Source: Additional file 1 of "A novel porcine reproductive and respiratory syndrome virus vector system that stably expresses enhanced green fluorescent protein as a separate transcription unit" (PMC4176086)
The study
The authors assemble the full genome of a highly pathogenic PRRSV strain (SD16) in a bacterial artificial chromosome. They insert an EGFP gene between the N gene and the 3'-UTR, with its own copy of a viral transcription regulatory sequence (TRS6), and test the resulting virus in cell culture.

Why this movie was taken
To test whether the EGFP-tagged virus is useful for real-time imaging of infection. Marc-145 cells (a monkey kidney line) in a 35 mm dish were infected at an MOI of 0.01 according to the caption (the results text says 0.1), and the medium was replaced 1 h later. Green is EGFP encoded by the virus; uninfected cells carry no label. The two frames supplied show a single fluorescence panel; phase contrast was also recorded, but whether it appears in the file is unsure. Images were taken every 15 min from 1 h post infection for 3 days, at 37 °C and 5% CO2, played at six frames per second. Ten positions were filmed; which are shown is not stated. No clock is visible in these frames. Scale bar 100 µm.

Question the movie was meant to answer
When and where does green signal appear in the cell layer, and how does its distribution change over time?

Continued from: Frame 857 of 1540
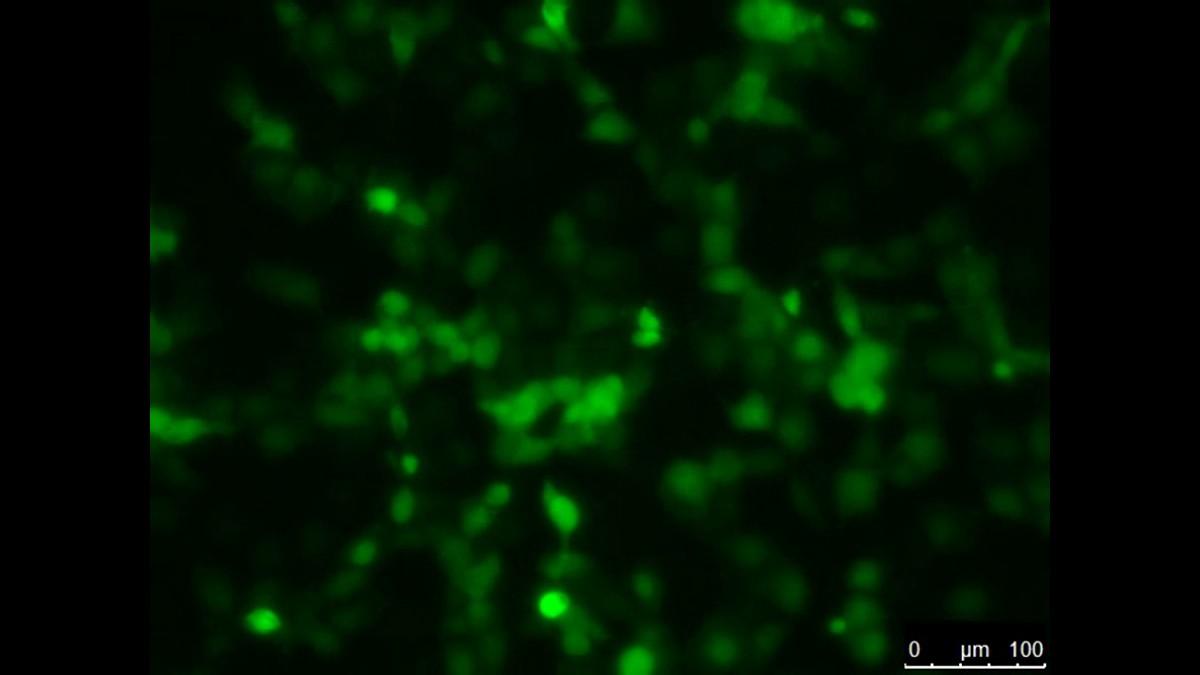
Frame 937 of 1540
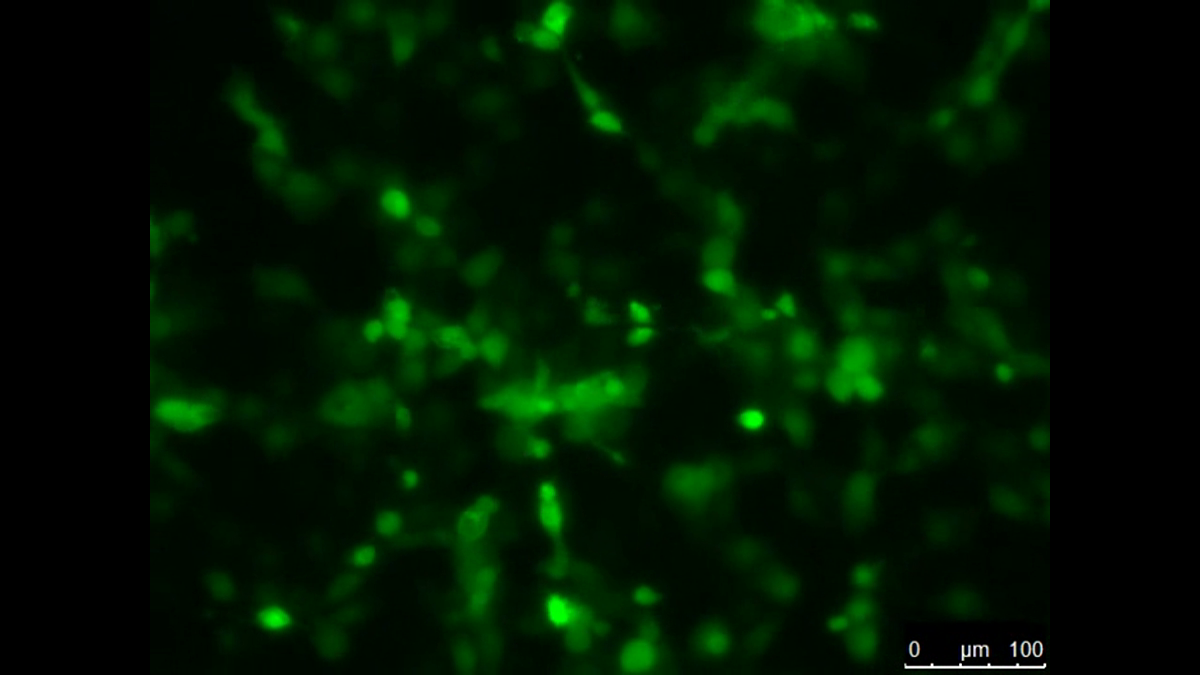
The layer is shifting further from spread toward cytopathic change: few new cells clearly switch on EGFP, while several infected cells collapse or break up, by about 48 h at one image every 15 min. Total EGFP in the field still climbs by about a tenth, so expression continues in cells already infected. Right of the central knot, an irregular cell draws in gradually, then condenses within the last hour or so into a very bright oval about 15 µm wide. The brightest round cell, stable for many hours, turns lopsided and lobed in the last half hour or so. The spindle cell below the knot pinches off a rounded lobe at one end. These changes fit apoptotic shrinkage and blebbing, without clear lysis or a death marker.

The knot's dark space closes as its upper cells merge into a band; a thin, knobbed process extends below, and part of the lower arc shrinks to a small body. The two lobes above it separate while small fragments appear nearby, strengthening the apoptosis reading. A bright-rimmed, dim-centred cell at lower left may contain a vacuole or wrap around a neighbour.

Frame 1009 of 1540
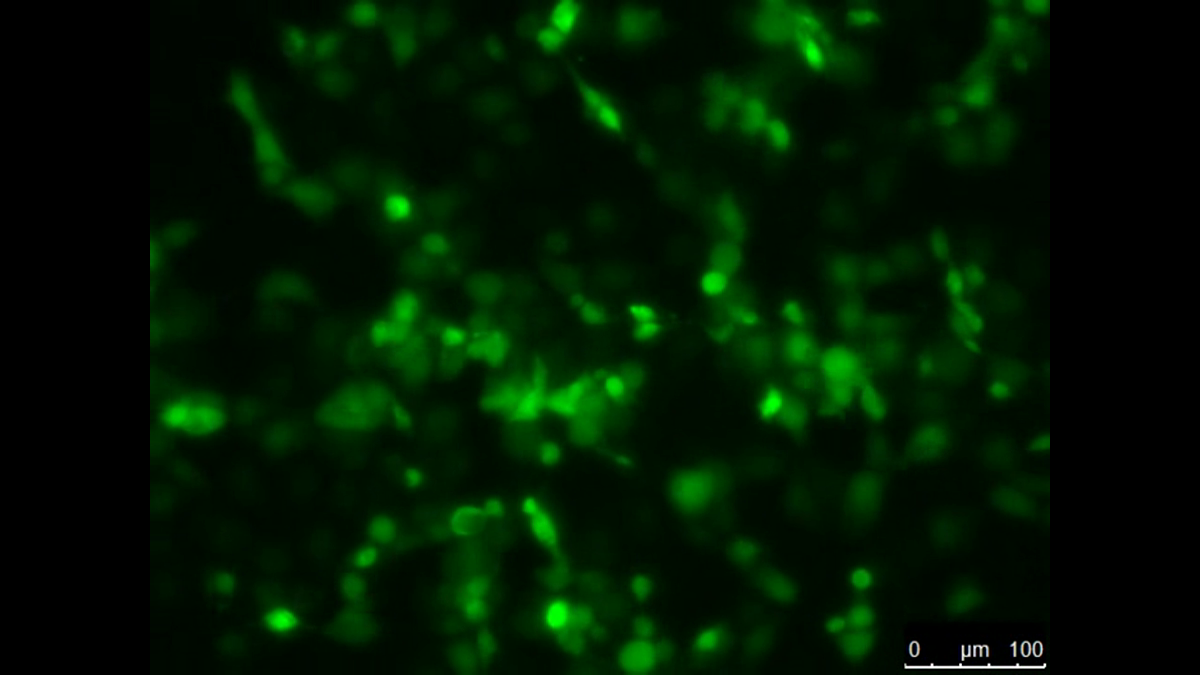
The layer moves further into contraction and break-up by about 51 h, at one image every 15 min, with little new spread. The field's total EGFP is nevertheless still rising, by about a tenth, so surviving infected cells probably go on expressing it. At the upper right, a broad branched group retracts over 1 to 2 h into separate rounded bodies, while an irregular dim patch below it resolves within about an hour into a chain of narrow, pointed, brighter bodies. These local gains come mainly from cells shrinking; this fits apoptosis or detachment of infected cells, but no death marker separates them.

The oval right of the central knot, which had just condensed, shifts about 20 µm to a dimmer neighbour, then stays there, dimmer and angular. A small body near the bottom wanders roughly 25 µm and partly returns. Both are probably loosely anchored after losing adhesion, though crawling is possible.

The brightest round cell becomes smooth again, so I overread its lopsidedness as blebbing. The bright-rimmed cell keeps its dim centre for hours, favouring a lasting structure, either a vacuole or an enclosed neighbour.

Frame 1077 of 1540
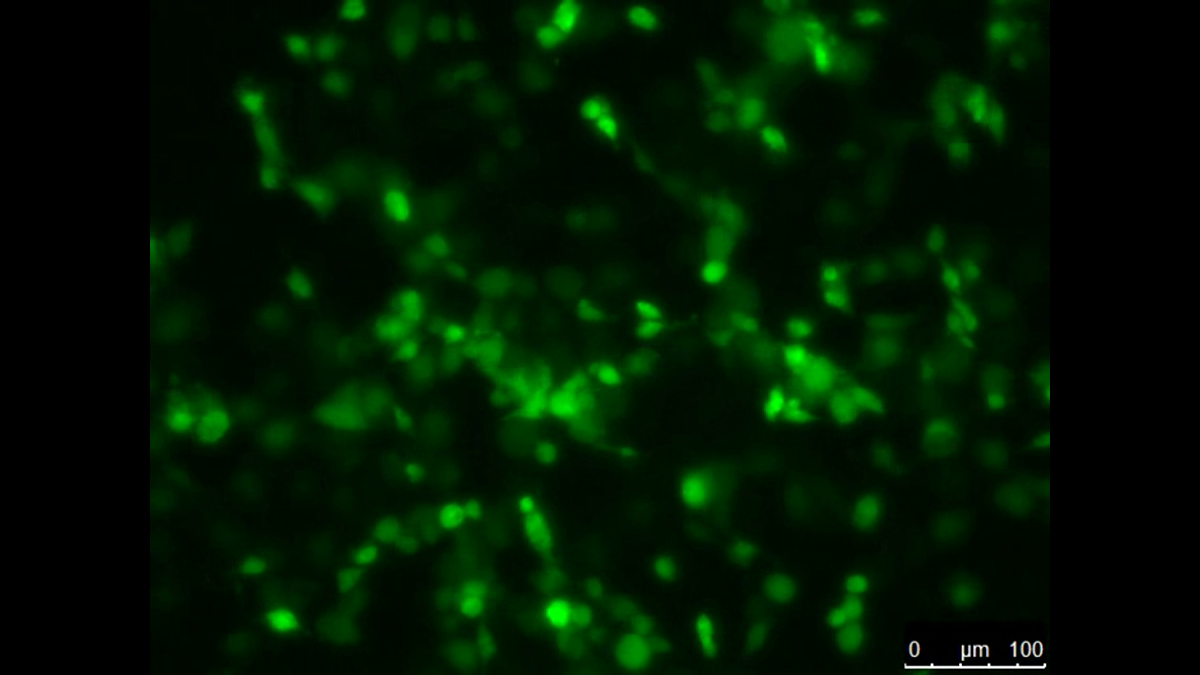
The layer stays in its cytopathic phase: infected cells keep collapsing, with little clear new EGFP expression, by about 55 h at one image every 15 min. Right of the central knot, a dim patch condenses within about half an hour into a bright two-lobed body. The dimmer neighbour of the angular cell then contracts and splits into jagged lobes, while the group above it draws together. The spindle cell near the top retracts into a compact, lobed body, and a faint arched cell at left gives way to a small, brighter body, probably by collapse. Shrinkage and lobing with retained EGFP again fit apoptosis, though detachment or contraction alone could explain some cases. Total EGFP in the field has stopped rising, so loss now roughly balances new synthesis.

The bright-rimmed cell rounds up and its dim centre closes over 1 to 2 h, so the feature was less lasting than I suggested. A vacuole may have collapsed, or the cell may have contracted over a gap or neighbour.

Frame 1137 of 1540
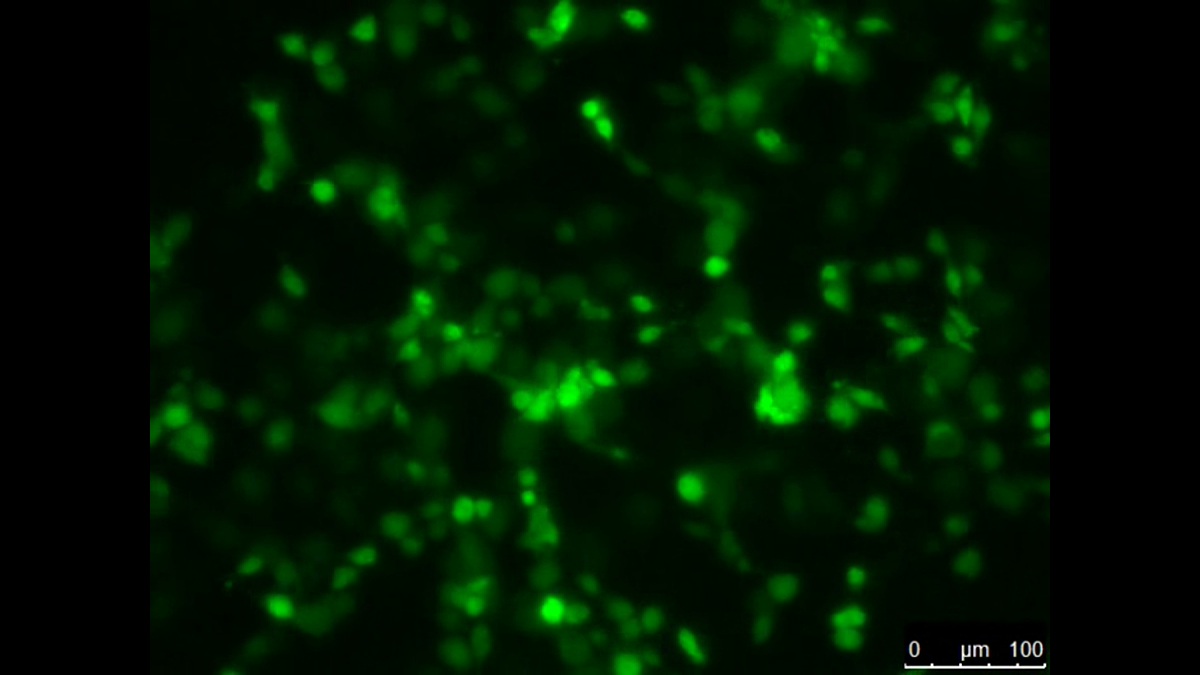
Cell damage now pulls neighbours together as groups, with little clear new EGFP expression, by about 58 h at one image every 15 min. Right of the central knot, the large cell and the jagged lobes beside it hold their shape for over 2 h. Then, within a single 15 min step, they draw into one bright, lobed mass about 40 µm across, leaving the cells to the right behind, with small specks nearby. The knot likewise retracts its fan-shaped left side late in the interval. Such speed suggests attachments to the dish giving way under actomyosin tension while cells still hold each other. EGFP concentrates as they contract, and total EGFP in the field stays flat, so the brightening need not mean new synthesis. Fusion is possible but unproven.

A tapered cell at upper left abruptly rounds up, while the round body below the knot moves down to the spindle cell's bead, probably from weak anchorage. The two-lobed body separates, so it may have been two cells. My reading of the jagged lobes as apoptotic splitting is weakened by their gathering into the mass.

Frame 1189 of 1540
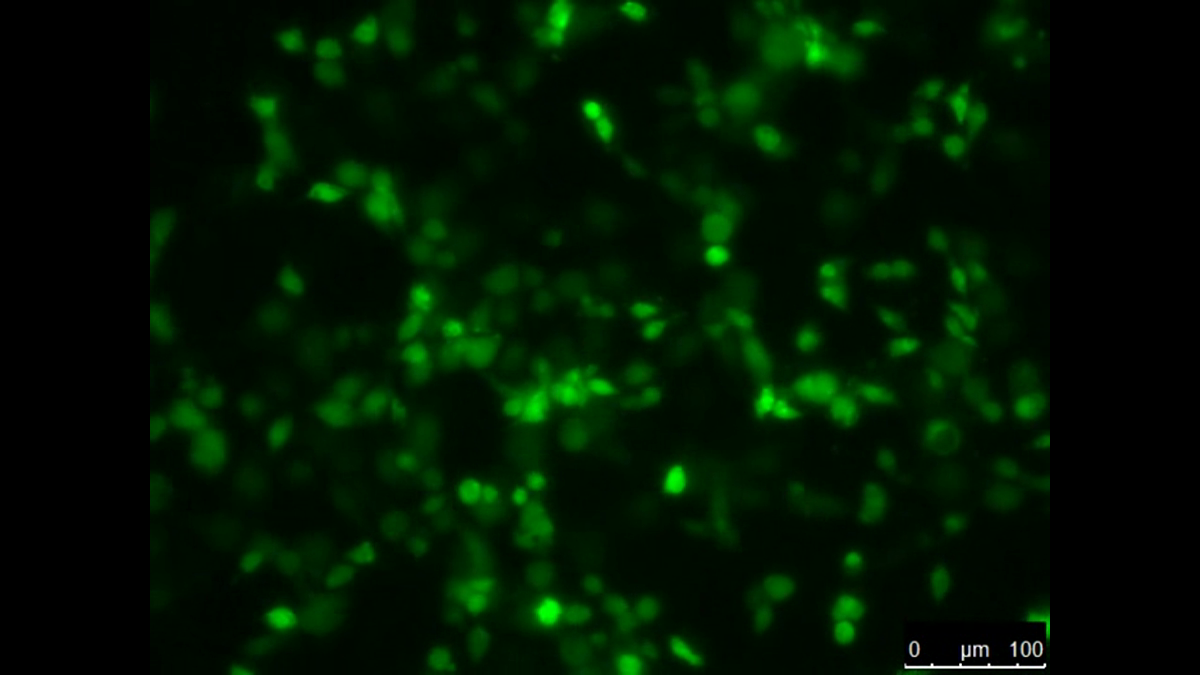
The layer's cytopathic phase continues, with little clear new EGFP expression, by about 60 h at one image every 15 min. Right of the central knot, the lobed mass opens within about half an hour into a smooth, broad cell beside its right-hand neighbours and jagged bright lobes left behind. Both then hold for about 2 h, so the gathering was a brief contraction rather than fusion, and stable jagged lobes again fit apoptotic break-up.

Below that group, a round bright cell stays smooth for over an hour, then shrinks and brightens into a compact, angular oval. The speed suggests apoptotic volume loss concentrating EGFP, with its membrane still largely intact. Under the knot, the fan-shaped cell loses its knobbed process within about half an hour, leaving a dim round body; signal near its right side then condenses into a curved body, consistent with lost adhesion or collapse.

The upper-left cell that had rounded turns lobed, then smooth and tapered, so blebbing-like shape alone does not prove death.

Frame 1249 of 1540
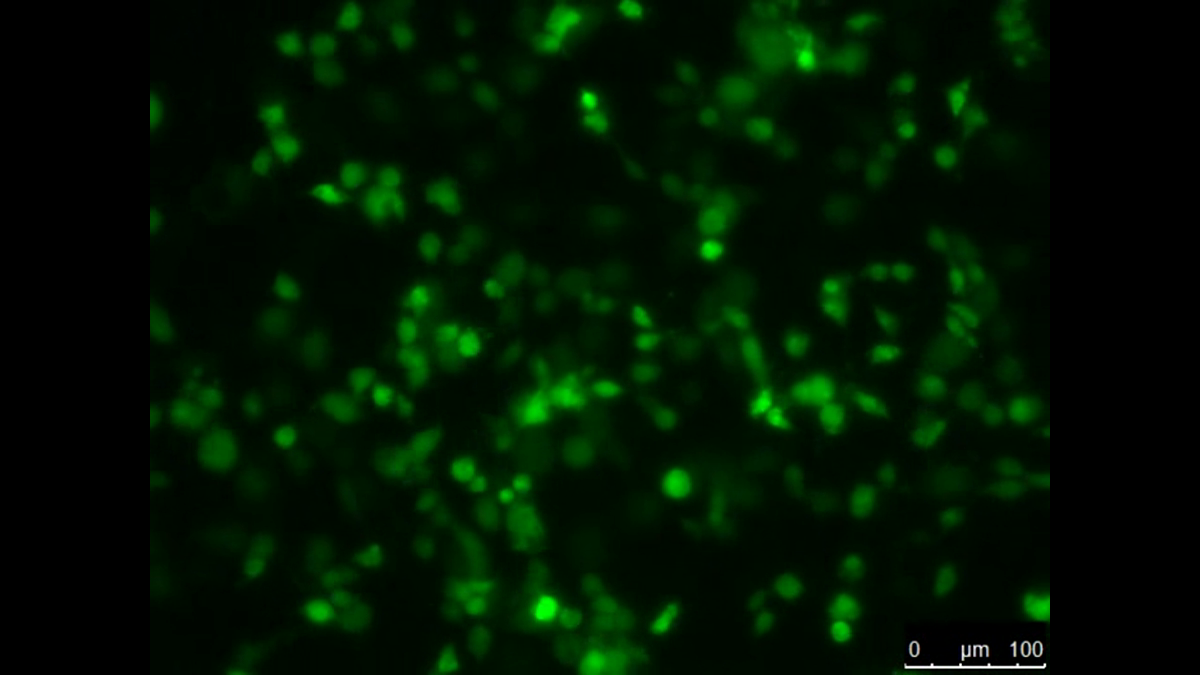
The layer stays in its cytopathic phase, with infected cells losing their spread shape and little clear new EGFP expression, by about 63 h at one image every 15 min. Left of the central knot, one cell condenses into a small bright body over about an hour and a half. Later a round bright body emerges from the broad cells above it, a nearby spindle rounds up, and a dim column draws into a lobed mass. The knot also withdraws its thin left-hand process, and an upper-left chain resolves into separate round bodies, as expected when adhesions fail under cortical tension.

Lobing and recovery occur side by side. At the upper right edge, a broad patch becomes divided late into several dim lobes about 10 µm across; this could be apoptotic fragmentation or only neighbours drawing apart. By contrast, the angular oval below the right-hand group becomes round and smooth again, about 20 µm wide, back to its earlier size and brightness, so my inference of apoptotic volume loss there was premature; it was a reversible contraction.

A compact bright cell in the upper left appears within about half an hour, too fast for new synthesis; it probably collapsed from a dim cell or drifted in.

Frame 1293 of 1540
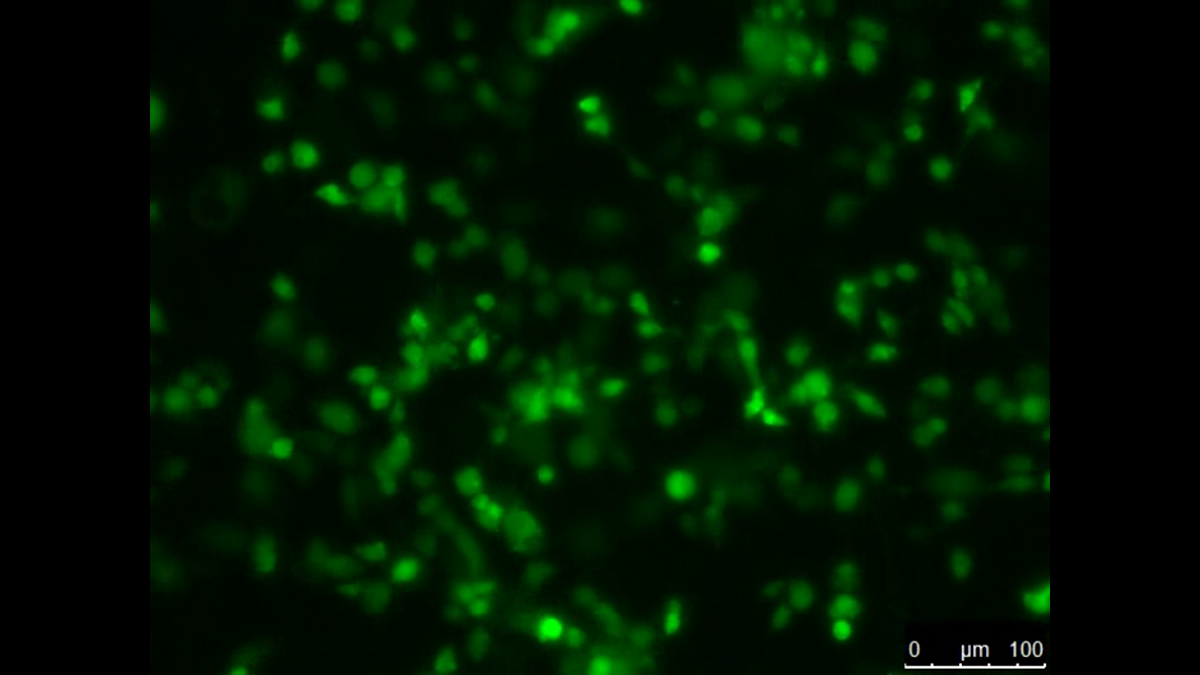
Infected cells are now separating and detaching, with no clear new EGFP expression, by about 65 to 66 h at one image every 15 min. Left of the central knot, the broad cells beside the round bright body hold for about an hour, then break within 15 min into irregular pieces that keep their signal. This fits apoptotic fragmentation better than reversible contraction, though separating neighbours remain possible.

A diffuse, strongly fluorescent body about 60 µm wide crosses the lower left in just three images, moving about 70 µm in 15 min, and then disappears. It is probably a detached clump of infected cells floating above the focal plane. Just after it passes, a bright cell shifts about 40 µm within 15 min, perhaps knocked loose or dragged. Such floating material makes drift more plausible for earlier sudden arrivals, and detached cells could carry virus to distant sites.

Not every cell rounds: a large round cell at the far left shifts, broadens and elongates until it touches its smaller neighbour, so some infected cells may still remodel or re-spread.

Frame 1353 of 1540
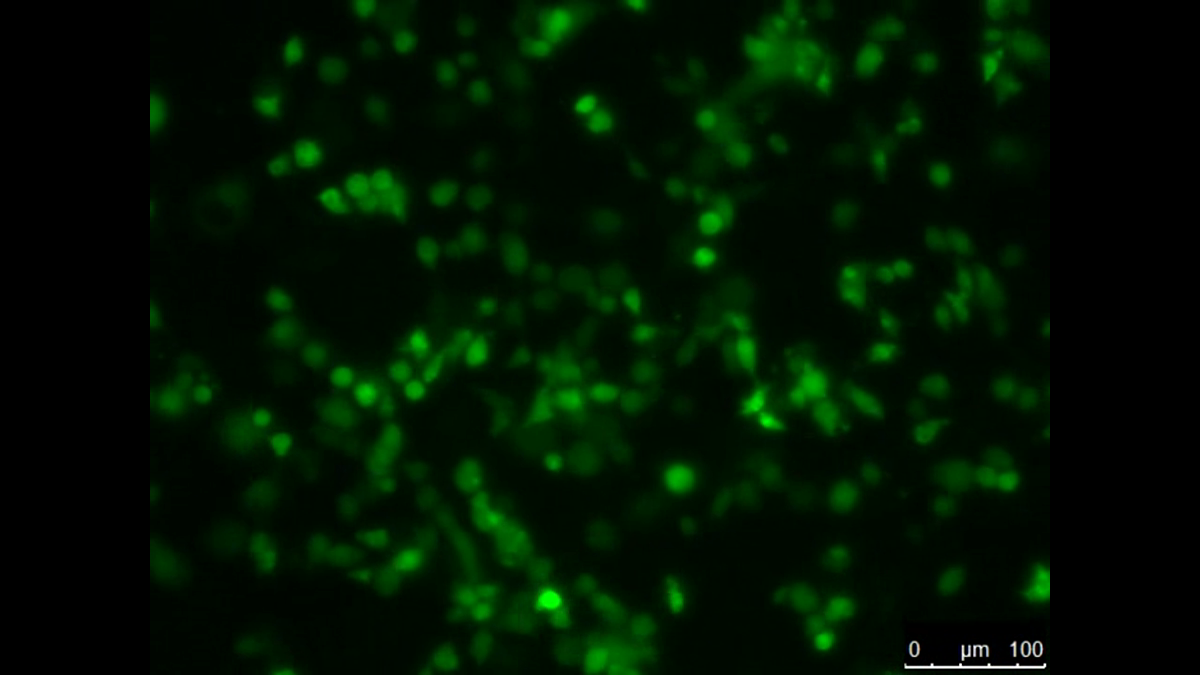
The layer remains in its cytopathic phase, with no clear new EGFP expression, by about 68 to 69 h at one image every 15 min. Left of the central knot, the irregular pieces sort within about 2 h into smooth round bodies roughly 15 µm wide and one thin diagonal body, then hold for about an hour. I overcalled apoptotic fragmentation there: these may be small contracted cells that separated from their neighbours.

The knot loosens within the first half hour, dims and draws out a pointed edge that persists. Flattening or a focus change would spread its EGFP signal, so local dimming need not mean lysis. The field's total EGFP also falls by about an eighth, however, so some signal is being lost through leakage, detachment or bleaching. At far left, a small round body brightens at one end of the broad elongated cell, which then shifts, blurs and dims, so it was probably loosening rather than re-spreading.

Right of the knot, a thin strand between two infected cells shortens late, while the neighbouring group becomes ragged with tiny specks. This suggests adhesions failing under tension, with probable blebbing; most cells still hold their EGFP.

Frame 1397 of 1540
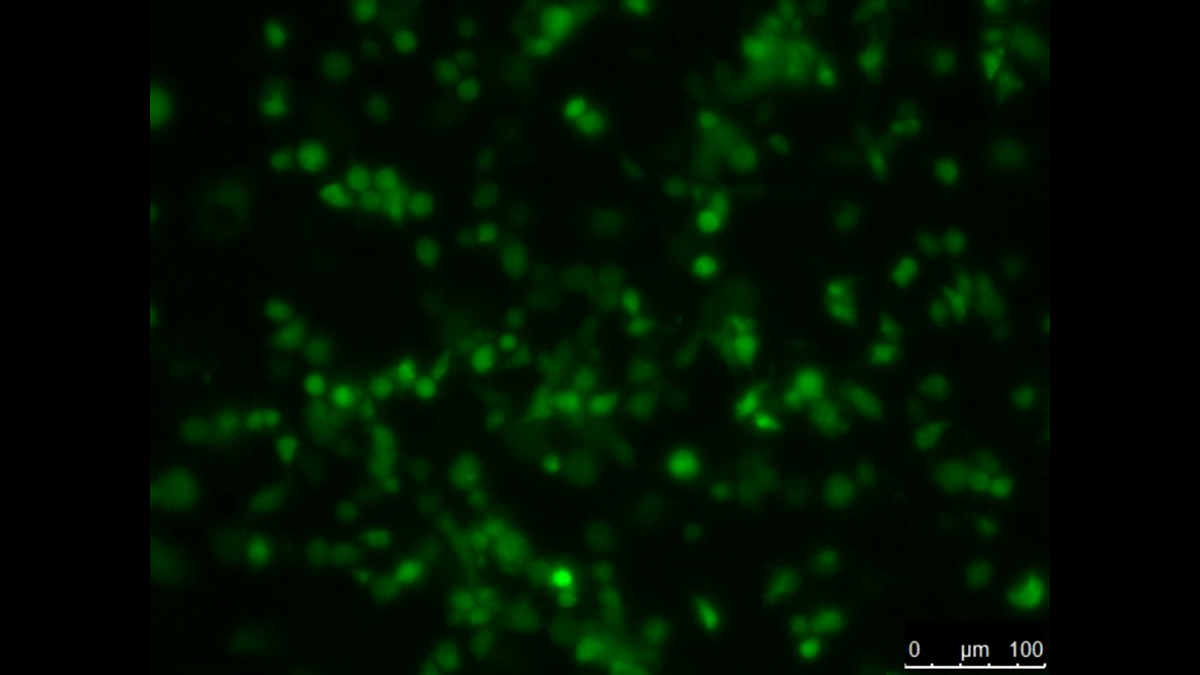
The layer stays in its cytopathic phase, with contacts between infected cells giving way and no clear new EGFP expression, by about 71 h at one image every 15 min. Below and left of the central knot, a column of joined cells holds for about an hour, then within roughly half an hour separates from the round cell at its upper end. It draws down into a ragged, dimmer mass, leaving a small bead behind. The very bright cell at its lower end also shifts toward it and gains a tail, so tension probably acts through the remaining attachments. EGFP stays within the pieces, which argues against widespread lysis, although the field's total signal is now more than a quarter below its level at about 51 h.

Right of the knot, a thin strand links a pair of small bodies to the two-lobed body for about half an hour, then vanishes, and the pair closes into one compact oval; a stretched attachment probably broke.

At far left, a large round body appears within 15 min and then stays, more likely a detached cell settling than new synthesis. The blurred cell nearby vanishes in the same step, so the two may be the same cell. The smooth bodies left of the knot line up and persist, supporting separated contracted cells there.

